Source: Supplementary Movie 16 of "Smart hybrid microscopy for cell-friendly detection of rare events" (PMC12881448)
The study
The authors build a microscope that watches living cells in label-free phase-contrast. A neural network scores the images as they arrive and switches on fluorescence only when it detects a chosen event, here a candidate mitochondrial division.

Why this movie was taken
It is one of five examples in which the division detector was used to trigger imaging of mitochondrial membrane potential. COS-7 cells (African green monkey kidney) were stained with TMRE, a dye that reports mitochondrial membrane potential. Left: phase-contrast (gray), with the network's event score overlaid in orange where it is above threshold; the paper identifies the tubular organelles seen in phase-contrast as mitochondria. Right: TMRE fluorescence (magenta); the panel is black and labelled "inactive" when fluorescence is off. Widefield imaging, 63x objective, 1 frame per second; the printed clock runs from 0 to 29 s. Scale bar 10 µm.

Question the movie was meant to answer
What do the mitochondrion and its TMRE signal do around the site the network detects, before, during and after the detection?

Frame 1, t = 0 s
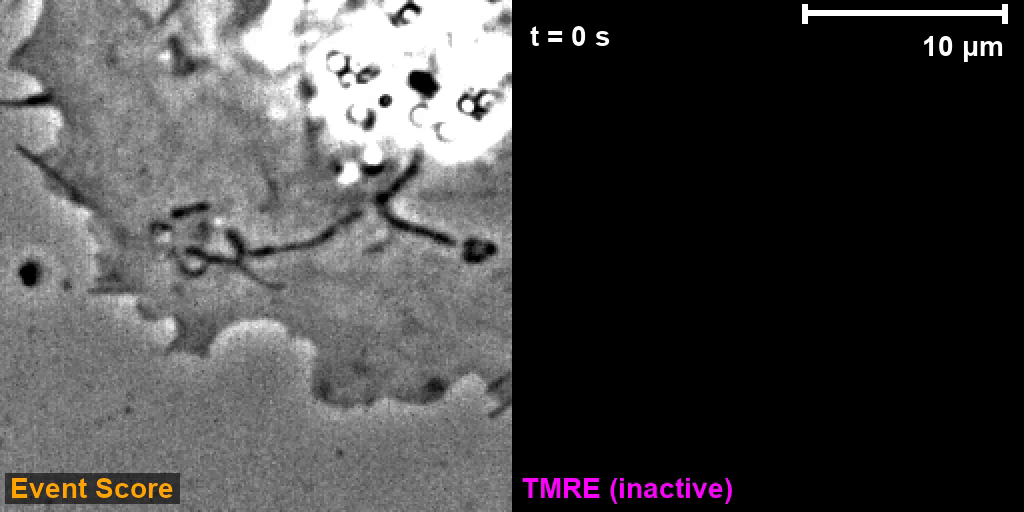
A COS-7 cell has spread a thin lamella, and in this flat margin single mitochondria can be followed without a label because their dense contents slow light more than the surrounding cytosol, making them dark threads in phase-contrast. The thick cell body beside it is crowded with round vesicles or droplets, and its mitochondria are hard to resolve.

Mitochondria respire and pump protons across the inner membrane. The resulting potential, negative inside, drives ATP synthesis and draws in the cationic dye TMRE. Their shape is remodelled continually: motors pull tubules along microtubules, mitofusins and OPA1 fuse them, and in other work ER contacts and actin constrict a site before DRP1 cuts it. The experiment asks whether potential holds, dips or differs between the daughters around such a cut.

At present, one long tubule lies between a looped cluster near the cell edge and a sharply bent mitochondrion that reaches the cell body. Its outer end is a blunt stub. Just inward of that stub, a thinner tubule from the cluster's loop meets or crosses it and continues as a fine side thread, so this may be one branched mitochondrion or two in contact. Its inner end stops about a micrometre short of the bent mitochondrion; that gap could be a past division, two neighbours that never joined, or a thin bridge too faint to see. The bent mitochondrion's other arm ends close to a compact, ring-like body of uncertain identity. No score is above threshold and TMRE is off, so the potential is still unknown.

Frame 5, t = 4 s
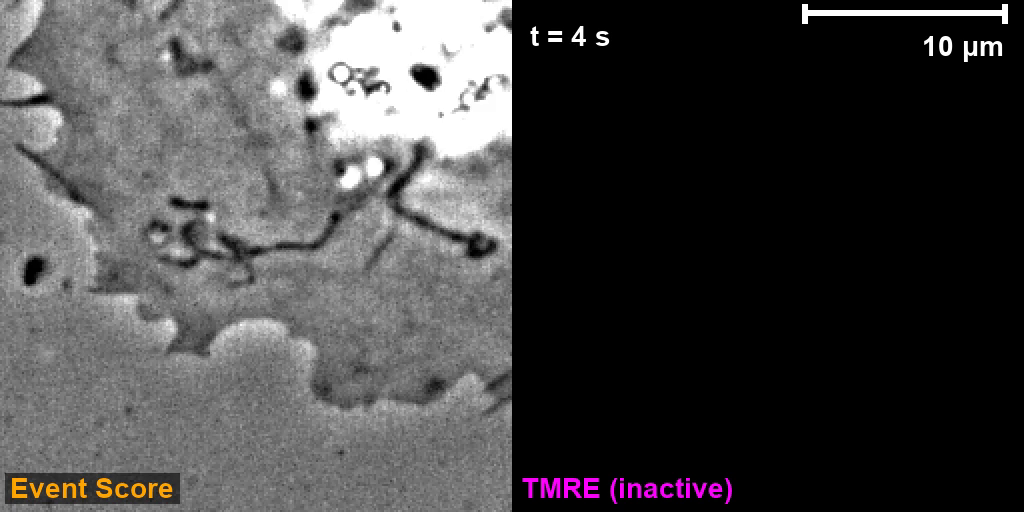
The long tubule is being bent and pulled but is still in one piece. Within about 2 s its free inner end kinks toward the vesicles beside the cell body and draws about a micrometre away from the bent mitochondrion, probably because motors or tethers tug on the tip while the outer part stays held at the cluster. A faint band now lies in the widened gap; it could be a thin or out-of-focus tubule, so a link there remains possible.

At 3 s, and in that frame only, the network scores a spot along this tubule, about 4 µm from its inner tip and 3 µm inward of its blunt outer stub. The spot lies inward of the place where the cluster's thin tubule meets it. The tubule looks slender there but unbroken at 4 s, so this may be an early constriction or simply a response to bending. TMRE remains off, leaving the potential unknown.

The fine side thread at the cluster curls back and shortens, while a faint thread beside the bent mitochondrion lengthens, perhaps a thin tubule pulled by kinesin, or ER. The ring-like body now abuts the bent mitochondrion's arm and may be its curled or swollen end.

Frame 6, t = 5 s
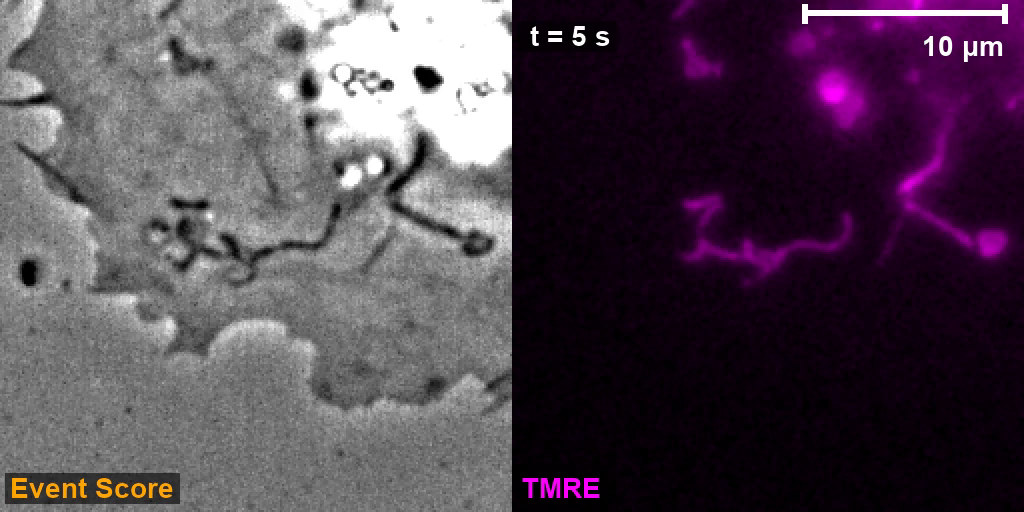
The mitochondria on both sides of the gap are energised: as TMRE imaging starts, the cluster's tubules, the long tubule and the bent mitochondrion all carry dye. The sudden appearance is the lamp switching on, not a rise in potential, so there is no earlier baseline. A short rod above the cluster, isolated in phase-contrast until now, is linked to the cluster's base by a dye-bearing stem, so it is joined to it or lies against it. The compact bodies nearest the cell edge hold no clear dye and are probably other organelles.

Dye runs unbroken through the site scored at 3 s, so no division is evident there. The long tubule's hooked tip ends cleanly, and the faint band beyond it carries no visible TMRE, which weakens the case for a polarised bridge across the gap.

The thread beside the bend does hold dye, so it is more likely a thin mitochondrial tubule than ER. The ring-like body is also TMRE-positive, probably a swollen or curled mitochondrial end, with a dimmer neck before it. Another narrow, dim spot separates the two arms at the bend; it could be a constriction, or the contact of two mitochondria. The inner arm is brighter, but in widefield that may reflect thickness rather than higher potential.

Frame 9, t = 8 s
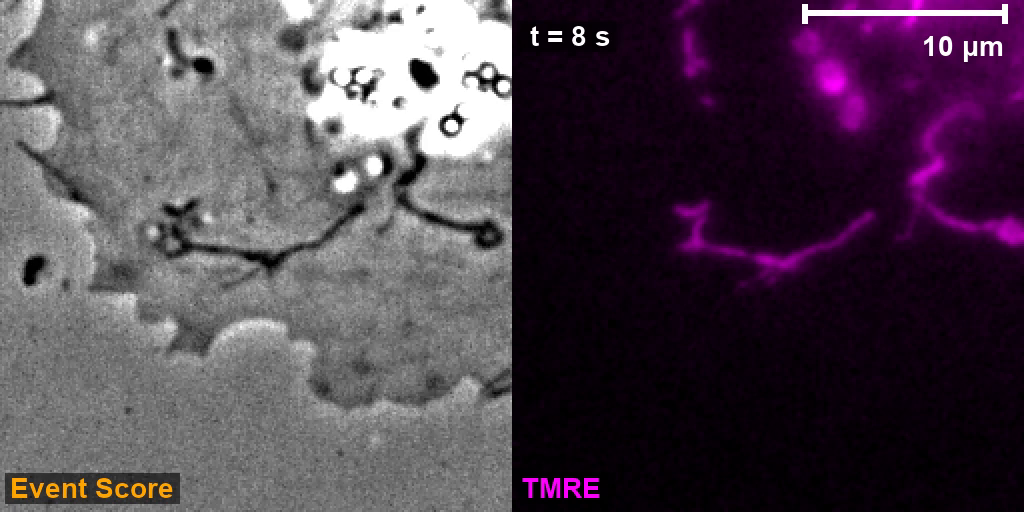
The mitochondria are being actively pulled, and a weak point appears on the long tubule without yet dividing it. The hook at its inner end straightens and the tip moves about a micrometre toward the bent mitochondrion, leaving a gap of roughly 2 µm without visible TMRE. The outer part is drawn taut, and the blunt stub swings down into line with the cluster's tubule, as expected if motors pull the inner tip while the cluster stays anchored. From 7 s TMRE dips by about a third just outward of the stub, where it meets the cluster's tubule: a narrow neck, or the seam between two touching mitochondria. The stretch scored at 3 s lies inward of this and stays continuous and dye-filled.

The thin thread proves to be a side tubule of the bent mitochondrion: it joins the bend at 6 s, turns its tip toward the long tubule at 7 s, then retracts by 8 s without fusing. The inner arm buckles into a zigzag, probably under compression. The ring-like end briefly seems detached in phase-contrast at 6 s, but dye still spans the neck and the join returns, arguing against a cut.

On a small mitochondrion nearer the cell body, a dye-bearing dot parts from one end by 8 s. No loss of TMRE signal, and so no obvious depolarisation, accompanies these movements.

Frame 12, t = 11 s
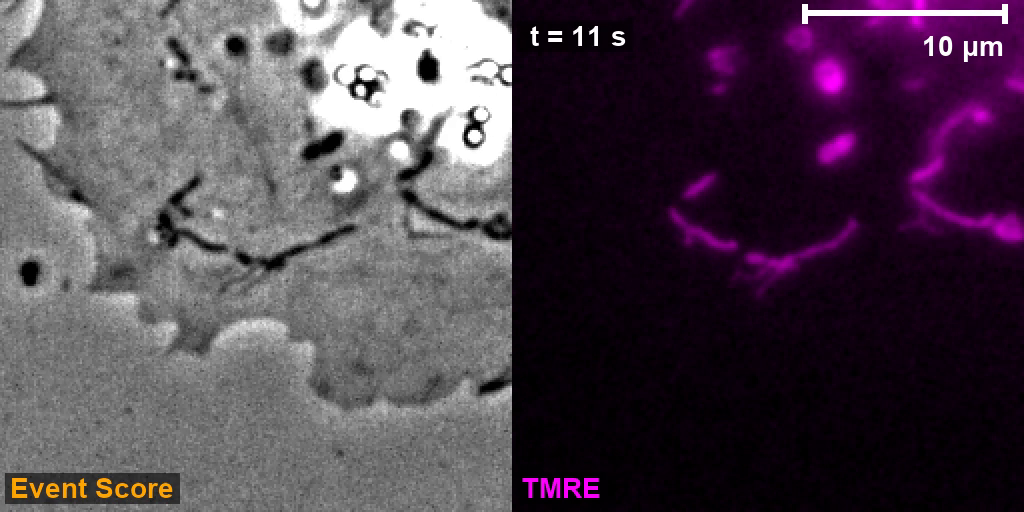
The long tubule now appears to divide, at the narrow neck that formed at 7 s rather than at the scored spot. The neck stays dim through 9 and 10 s, and by 11 s a gap of up to half a micrometre opens there, nearly 2 µm outward of the tubule's kink, in both phase-contrast and TMRE. A clear zone in both signals suggests separation, probably constriction completed by DRP1. Tension may have helped, since in COS-7 cells pulling force can drive DRP1-dependent cuts of thin tubules (PMC10998583). The inner piece's new end is the blunt stub seen at the start, so release of two adhering mitochondria is an alternative to a cut, and a very thin bridge could persist. The stretch scored at 3 s lies some 2-3 µm inward, still intact. No score is above threshold at this moment.

Both pieces stay polarised: their summed TMRE signal matches the parent's within a few percent. The short rod parts from the cluster in fluorescence by 9 s.

The dot near the small mitochondrion stays apart or touches it only loosely. The bent mitochondrion's side tubule curls back along its own arm, then takes a right-angled course, perhaps following cytoskeletal tracks. Dye still spans the bend, arguing against a cut there.

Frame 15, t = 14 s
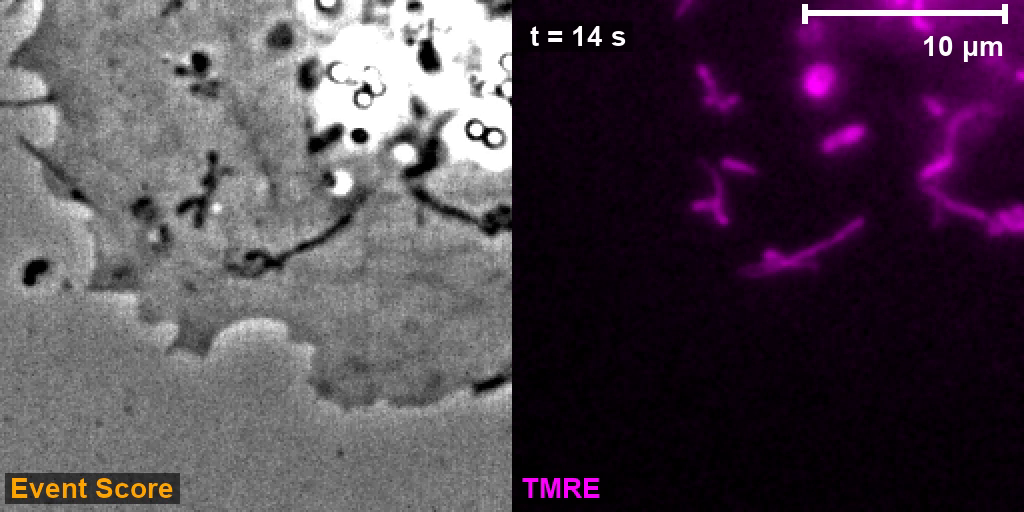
The division now looks complete. The gap of up to half a micrometre widens to about 2 µm by 14 s, and the two daughters move independently, making a persistent thin bridge very unlikely. The outer daughter folds at 12 s, then swings inward as a small branched piece, probably because motors or stored tension can move it once the cut end is free. It leaves the undyed compact bodies behind near the cell edge, which supports their being other organelles.

The short rod touches or overlaps the outer daughter around 13–14 s. By the TMRE view at 14 s the daughter has drawn out a thin tubule that passes beside the rod, but the rod is still separate there, so fusion is not established. The inner daughter keeps its place while its cut end hooks and its fine side tubules curl into a loop.

Both daughters retain strong TMRE about 3 s after separating, with no obvious depolarisation. The small mitochondrion's dot has rejoined or come to lie against its parent by 13 s. The bent mitochondrion's side tubule again reaches toward the inner daughter, then withdraws without visibly joining it.

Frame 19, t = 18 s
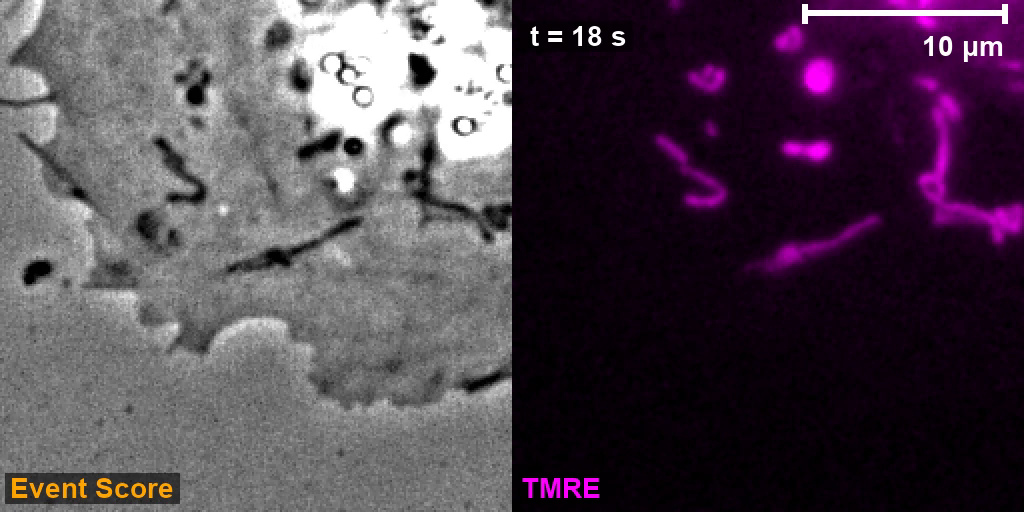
The outer daughter now meets the rod end to end. The rod crosses its thin tubule at 15 s and lies alongside it at 16-17 s, briefly enclosing a narrow lens. By 18 s the two make one zigzag line with a hooked end in both phase-contrast and TMRE. Mitofusin- and OPA1-driven fusion is possible, but the junction is narrow and about a quarter to a third dimmer than its neighbours, so tight docking fits as well.

The inner daughter sends a fine side tubule inward at 15-16 s, withdraws it and straightens. About 2 µm from its inner tip a narrow spot dims by some 40% at 16 s and refills by 18 s, as deep a dip as the neck that preceded the break, yet no cut follows. The faint band beyond its tip is gone by 18 s, making a link across that gap less likely still. About 7 s after separating, the daughters lie over 3 µm apart, and both hold TMRE without obvious depolarisation.

The small mitochondrion becomes beaded, and its dot parts again by 17 s, possibly a peripheral division or a stretched thin link. The bent mitochondrion's inner arm pokes past the bend toward the inner daughter at 15-16 s, then curls into a small ring.

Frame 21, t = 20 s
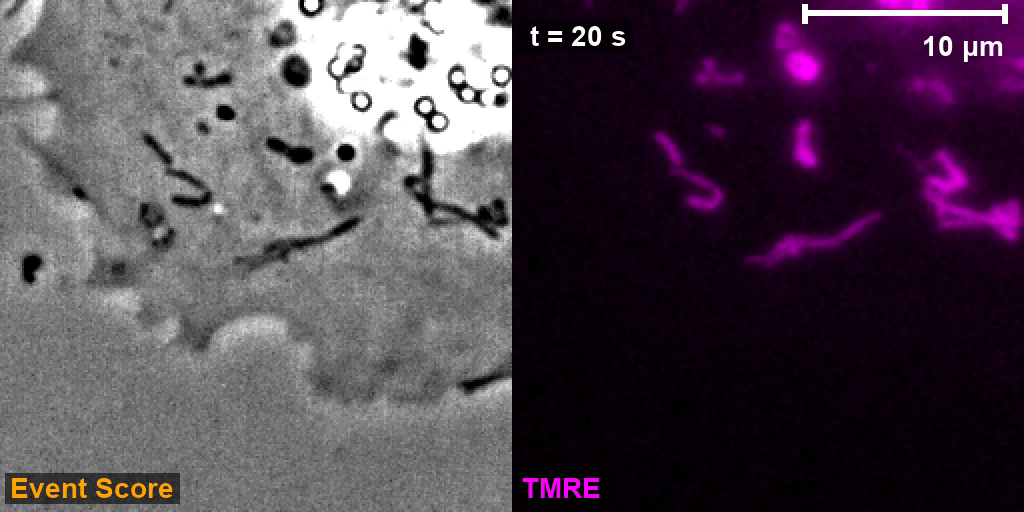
The divided mitochondrion stays as two energised pieces. About 9 s after separation, both daughters retain clear TMRE signal and neither shows obvious depolarisation. The outer daughter's join to the rod becomes less secure: by 20 s a narrow, dim break marks the contact in both phase-contrast and TMRE, and the daughter's tip slightly overshoots the rod's end, so touching without fusion is at least as likely. The inner daughter keeps its place while its cut end spreads into fine, faint branches.

The bent mitochondrion changes most. At 19 s its inner arm parts in TMRE from dye-bearing material nearer the cell body, and by 20 s it recoils into a zigzag at the bend. This may be a division or release from an overlapping neighbour; the bright cell body hides the site in phase-contrast.

The dot shed by the small mitochondrion remains separate and dimly TMRE-positive, while its parent unfurls. A dark round body moving past them lacks visible TMRE, so it is probably a vesicle.

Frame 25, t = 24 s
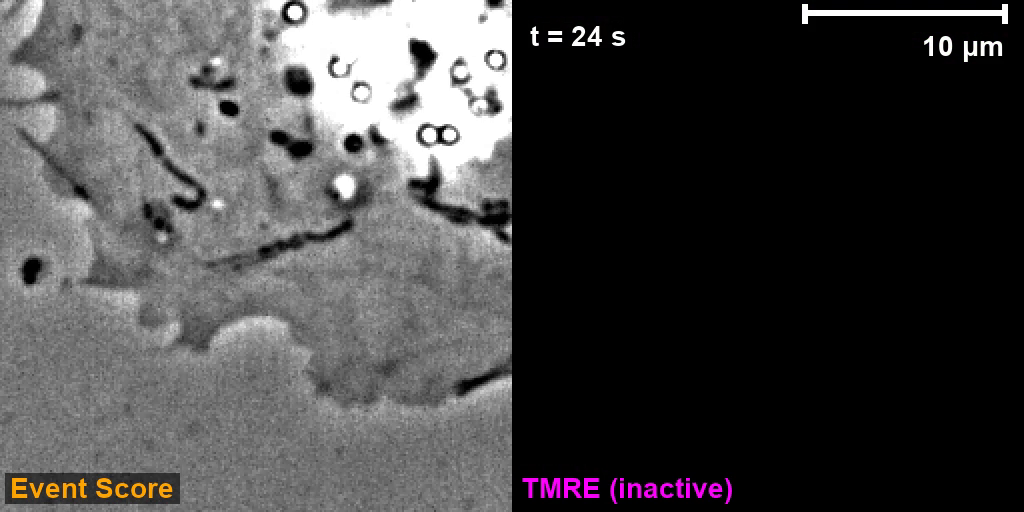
Both daughters are still energised about 12 s after separating: at 23 s, the last fluorescence view, each carries the same summed TMRE signal as just after the cut, to within a few percent. Darkness at 24 s is the lamp switching off.

The outer daughter's contact with the rod stays narrow and dim until 22 s. It largely fills with dye at 23 s and becomes one smooth, hooked tubule in phase-contrast by 24 s. Fusion is therefore likelier than at 20 s, although matrix mixing was not tested and tight docking is not excluded.

The inner daughter gathers its fine branches into a thin tail, already forked at its end at 22-23 s, that extends more than a micrometre outward, probably along a microtubule. The tail's weaker TMRE may simply reflect its thinness, and the beading behind it does not show another cut.

The bent mitochondrion's recoiled arm loops at 21 s, then settles into a short stub as the rest draws into a tighter bundle. Very faint dye between the stub and the piece nearer the cell body at 22–23 s hints at a thin link, so the possible division there remains unproven.

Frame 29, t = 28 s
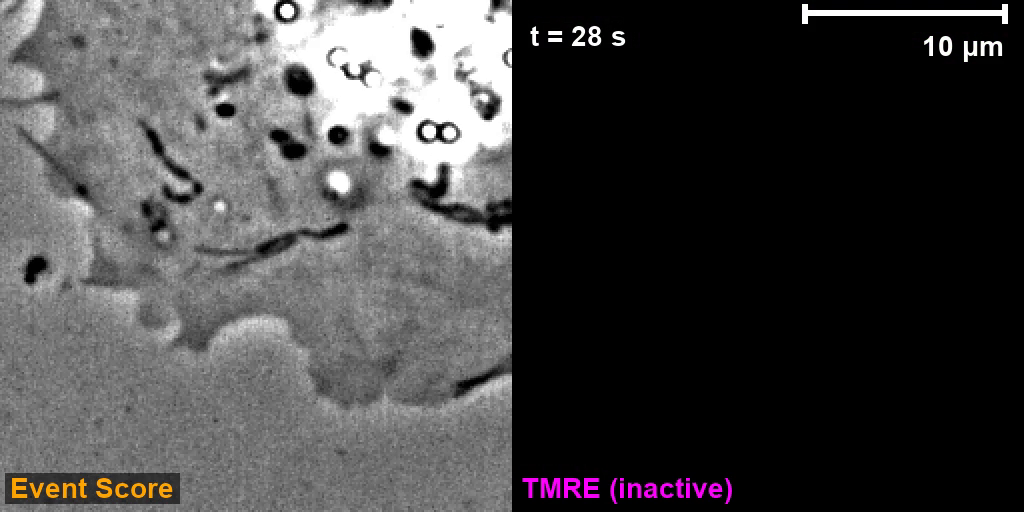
The daughters remain separate, about 2 µm apart at their nearest ends, and continue to reshape independently, so this division has not reversed within some 17 s. With TMRE off, their potential after 23 s is unknown, and no score is above threshold.

The inner daughter's tail opens by 26 s into two fine prongs, and by 28 s the thicker stretch behind them parts into a narrow, lens-shaped loop. The tail was therefore probably two thin tubules lying side by side, now spread by different pulls or tracks. The slender neck inward of the loop stays continuous, giving no evidence of a second cut.

The outer daughter and rod fold into a sharp V by 27 s and still move as one piece. This fits fusion, though firm docking could do the same, and the tubule looks uneven at 28 s.

The bent mitochondrion's stub swings upright while its adjoining strands part slightly, as if loosely bundled; its possible division remains unresolved.

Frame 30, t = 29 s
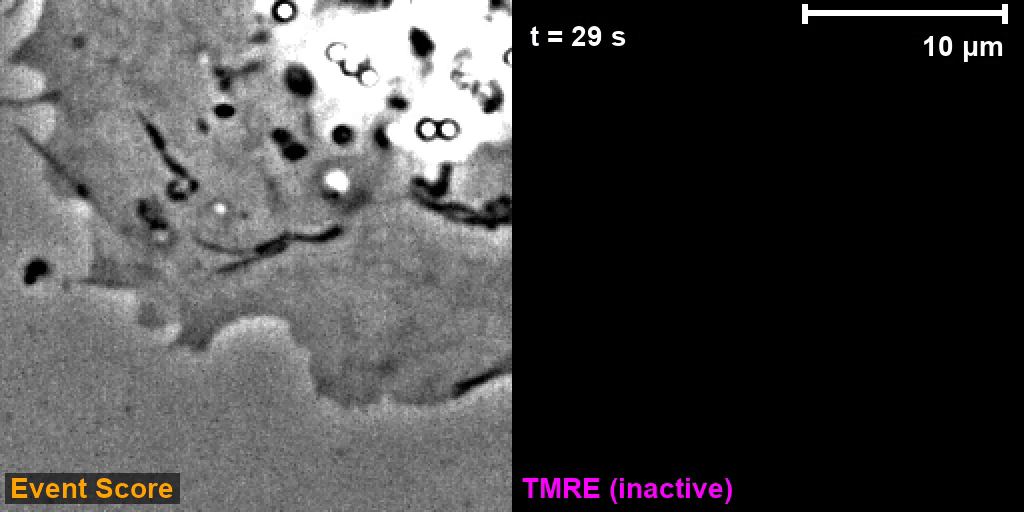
The two daughters end the movie separate, with roughly 2 µm between their nearest ends, some 18 s after the division. In the last second, the outer daughter's short lower arm curls from a hook into a small ring, probably by bending back on itself; whether its tip has fused or only touches cannot be told. The inner daughter's upper prong bends toward the outer daughter without reaching it, while its lens-shaped loop shortens and narrows. This fits two flexible, adjacent strands, and the neck behind them stays continuous. The bent mitochondrion's strands also draw closer together, its stub staying upright.

Overall, the one-frame score at 3 s preceded a break on the same tubule by about 8 s, but some 2-3 µm further outward; the scored stretch itself never parted and stayed within the inner daughter. The parent was polarised before the cut, and both daughters kept their TMRE signal, steady within about 10%, until 23 s, so this division apparently caused no sustained depolarisation. Small or subsecond dips, and later changes, remain untested.

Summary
Mitochondria in a COS-7 cell's thin margin are continually pulled, cut and joined while proton pumping keeps their inner membranes polarised, the state TMRE reports. At 0 s one long tubule has a free tip near the cell body and a blunt outer stub, beside which a thinner tubule from a looped cluster meets or crosses it. At 3 s the network scores one spot along it, and by 4 s its inner end has kinked, probably under motor force. TMRE, visible from 5 to 23 s, shows it polarised. By 8 s it is taut, with a dim neck just outward of the stub; the neck persists and parts by 11 s, probably through DRP1, though release of two adhering mitochondria would look similar. By 14 s the daughters are about 2 µm apart and moving independently. The outer daughter then meets a short rod that had parted from the same cluster at 9 s; their contact stays narrow until 22 s, but by 24 s they look like one tubule. The inner daughter splays into two fine prongs by 28 s. The daughters are still separate at 29 s.

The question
The movie answers this partly. The tubule was intact at 3–4 s, polarised at 5–10 s with a neck about a third dimmer from 7 s, and visibly broken at 11 s in both phase-contrast and TMRE. Frames at 12–14 s confirm separation. The daughters' summed TMRE matched the parent's within a few percent, and each stayed steady within about 10% until 23 s, about 12 s after the break, so neither visibly depolarised. The detection preceded the cut by about 8 s, but the cut fell some 2–3 µm outward of the scored spot, which stayed intact. Whether the network sensed the coming division or merely bending is therefore unclear. There is no TMRE baseline before 5 s and none after 23 s, and small, local or subsecond dips could be missed in widefield.

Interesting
The outer daughter probably fuses with the rod within about 13 s of division, a neighbour it seemed joined to at 5–8 s. In HeLa and mouse cells fission followed by fusion was the commonest paired sequence (PMC3359327), and retained potential may permit it, since depolarisation inactivates OPA1 by cleavage (PMC5346411). Confidence is moderate, as docking could look alike. Matrix photoactivation would test mixing; mitofusin or OPA1 loss should prevent it.

A narrow neck does not always lead to a cut. The neck at 7–10 s parted, yet an equally deep TMRE dip on the inner daughter at 16 s refilled by 18 s. Confidence in the dips is good, in their cause low. Labelled DRP1 and ER would show which necks carry the division machinery.

Polarised mitochondria extend and retract fine side tubules within seconds (5–8 and 14–16 s), resembling the KIF5B-driven tubulation described in COS-7 cells (PMC7478960). The movements are clear, the cause is not. Labelled microtubules and ER, with KIF5B depletion, would test it.

A small nearby mitochondrion parts from a dim dot at 8 s, regains it by 13 s and loses it again by 17 s. This may be a peripheral division, which other work links to disposal of damaged material (PMC9736104), but the return suggests a thin link or repeated contact. Confidence is low, because a small object also looks dim. Ratiometric potential imaging with a matrix marker, plus FIS1, MFF and lysosome labels, would help.

